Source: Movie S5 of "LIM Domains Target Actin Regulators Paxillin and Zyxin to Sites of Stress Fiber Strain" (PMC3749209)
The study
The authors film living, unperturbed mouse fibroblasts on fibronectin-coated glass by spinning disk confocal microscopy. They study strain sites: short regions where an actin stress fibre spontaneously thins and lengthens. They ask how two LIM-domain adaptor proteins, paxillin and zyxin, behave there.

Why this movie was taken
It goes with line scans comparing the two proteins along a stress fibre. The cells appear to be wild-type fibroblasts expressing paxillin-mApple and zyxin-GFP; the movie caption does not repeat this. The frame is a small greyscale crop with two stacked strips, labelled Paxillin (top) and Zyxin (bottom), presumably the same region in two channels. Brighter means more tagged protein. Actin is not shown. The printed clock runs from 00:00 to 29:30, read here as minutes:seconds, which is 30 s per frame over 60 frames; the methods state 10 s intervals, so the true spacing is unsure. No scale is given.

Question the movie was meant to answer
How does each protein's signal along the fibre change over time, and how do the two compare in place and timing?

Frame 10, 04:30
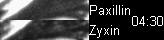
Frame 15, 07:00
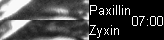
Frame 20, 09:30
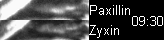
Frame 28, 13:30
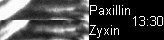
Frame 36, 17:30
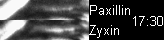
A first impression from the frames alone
The anchor's zyxin thins during the fibre's stretch and refills as the stretch stops, while paxillin stays high. Frames: from about 04:30-05:00 the outer part of the plaque becomes grey and patchy in zyxin, with small dark gaps at 08:00-10:30, while paxillin fills the same side to saturation. Zyxin returns there from about 12:30 and the area is nearly full by 16:00-17:30. The dip spans the fast stretching and the refill follows its slowing. Established: zyxin leaves adhesions faster than paxillin when tension falls. Inference: the anchor may lose load while its fibre yields and regain it after reinforcement, so zyxin relative to paxillin in an adhesion could report fibre damage elsewhere on the fibre. Alternatives are ordinary plaque growth with paxillin arriving first, or an unrelated fibre loading this part. Saturation hides much of the plaque, and this is one event.

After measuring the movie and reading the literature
Zyxin fills a growing adhesion after paxillin
In the one anchor point filmed with both proteins, both start to enter newly grown territory within seconds of each other, but zyxin takes two to three minutes longer to reach high levels, so its apparent thinning is mostly slow filling rather than loss.

The tests the load-loss idea needs, tension, actin and unsaturated ratios over many events, cannot be run here. What can be checked is one plaque in one movie.

Its outer part is zyxin-poor and paxillin-bright for a time, and zyxin fills it later. 'Thinning' misdescribes this. Both proteins begin with nearly the same outline. Paxillin's outer boundary then advances while zyxin's stays put and the inner edge retreats, so the bright zyxin area narrows from the inside.

Entry into the new territory is almost simultaneous: at a low grey level zyxin trails by a median of one frame, and in about a quarter of pixels it is tied or earlier. The delay grows to 11 frames at mid level and 17 near display maximum. Zyxin therefore stalls at an intermediate level and fills late. Fig 3B gives 600 s for this event, about 10 s per frame, so the high-level lag is about two to three minutes. Unknown display gains may exaggerate it.

Was zyxin lost? The zone mean rises from 123 to 230 with a 4% interruption at f12-14, inside the usual frame-to-frame variation; the dimmest pixels dip 8% and one patch falls from about 151 to 110. This coincides with recruitment at the strain site, f12-13, and is the main evidence left for load loss. Shared field jumps complicate fixed-pixel reading but do not abolish the lag.

Against load loss, the channel mismatch predates onset, and the plaque edge is about 38 degrees off the fibre, so its role as anchor is assumed. At the end of the movie zyxin leaves the core well before paxillin (124 versus 202 at f59) with strain signals only declining. Of two other usable movies, neither shows dip and refill: S7 is flat, S8 fades without refilling, although its early fall slightly exceeds that of a neighbouring spot.

All main figures were viewed. Fig 3B shows the plaque but analyses only the strain site. The nearest opened paper, PMC7841166, reports paxillin protruding beyond zyxin at outer adhesion ends; PMC3767655 reports zyxin leaving before paxillin. The temporal detail in this one plaque is all that remains.

Seen: slow zyxin filling of an outward-growing plaque. Untested: cause, load, true ratio. Verdict: ordinary adhesion remodelling is most likely (about 80%); coupling to the fibre's stretch is unsupported.

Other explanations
1. Load-loss reporter (first reader): about 8%. The tests it needs could not be run: tension, actin, unsaturated ratio, many events. FOR: 4-8% pause and local patch drop at onset, a stall ending as stretch slows; the source says adhesion force drops with strain events (citing its ref 6); zyxin leaves before paxillin under ROCK inhibition. AGAINST: mismatch predates onset; pause within step noise; no dip in S7 and no refill in S8; plaque edge about 38 degrees off the fibre (a check edge positions), so the anchor link is assumed. In plaque-core pixels both proteins are about 248 at f35, but by f59 zyxin is 124 and paxillin 202, with strain signals only declining: low relative zyxin is not specific to stretch.

2. Display gain, clipping and field jumps as the main cause: about 10%. FOR: clipping near 248, common jumps, lag growing with threshold. AGAINST: lag survives registration, and a zyxin fall in one patch is not a gain effect.

3. A local zyxin spot fading or moving: probably explains the 151 to 110 patch; compatible with the main reading.

4. Bleaching: cannot explain filling; under 2%.

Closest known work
Nearest: PMC7841166 (opened). Same: outer adhesion ends where paxillin protrudes beyond zyxin. Differs: U2OS cells, structured illumination, no strain site. Left as new: only the frame-by-frame filling course in one plaque, not a new principle.
PMC3767655 (opened): ROCK inhibition removes zyxin (tau 7-8 min) before paxillin (about 16 min). Same: zyxin first, as in f46-60 here. Differs: drug.
PMC5795008 (opened): four proteins in single adhesions through ROCK inhibition and recovery, heterogeneous. Same: separate protein changes. Differs: no fibre damage.
PMC3711034 (opened): AFM-damaged fibres recruit zyxin and paxillin. Passages read report nothing on zyxin loss in the anchor.
PMC5477492 (opened): zyxin recruited to some adhesions outside locally activated RhoA. Differs: added contractility.
PMC4982658, PMC6639384, PMC8112686: abstracts only.
From memory, unopened leads: early paxillin contacts acquiring zyxin later; zyxin loss after laser severing of a fibre.

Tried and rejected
Boxes moving with the inner edge gave a false dip (227, 164, 247), since they slide into unfilled plaque. A mask of initially saturated pixels falls equally in both channels, reflecting movement. Registering on the plaque itself confuses growth with drift, so jumps were estimated outside it. S4's 175, 142, 156 saturated pixels were rejected because the plaque crosses the border. S8's fading (141 to 92) was not counted: a separate zyxin spot fades similarly (66 to 45), though the plaque's early fall (141 to 114 by f21) is somewhat larger than the spot's (66 to 58), which goes mildly in favour of load loss. My first version's single lag of 12-20 frames was rejected: it applies only to high thresholds.

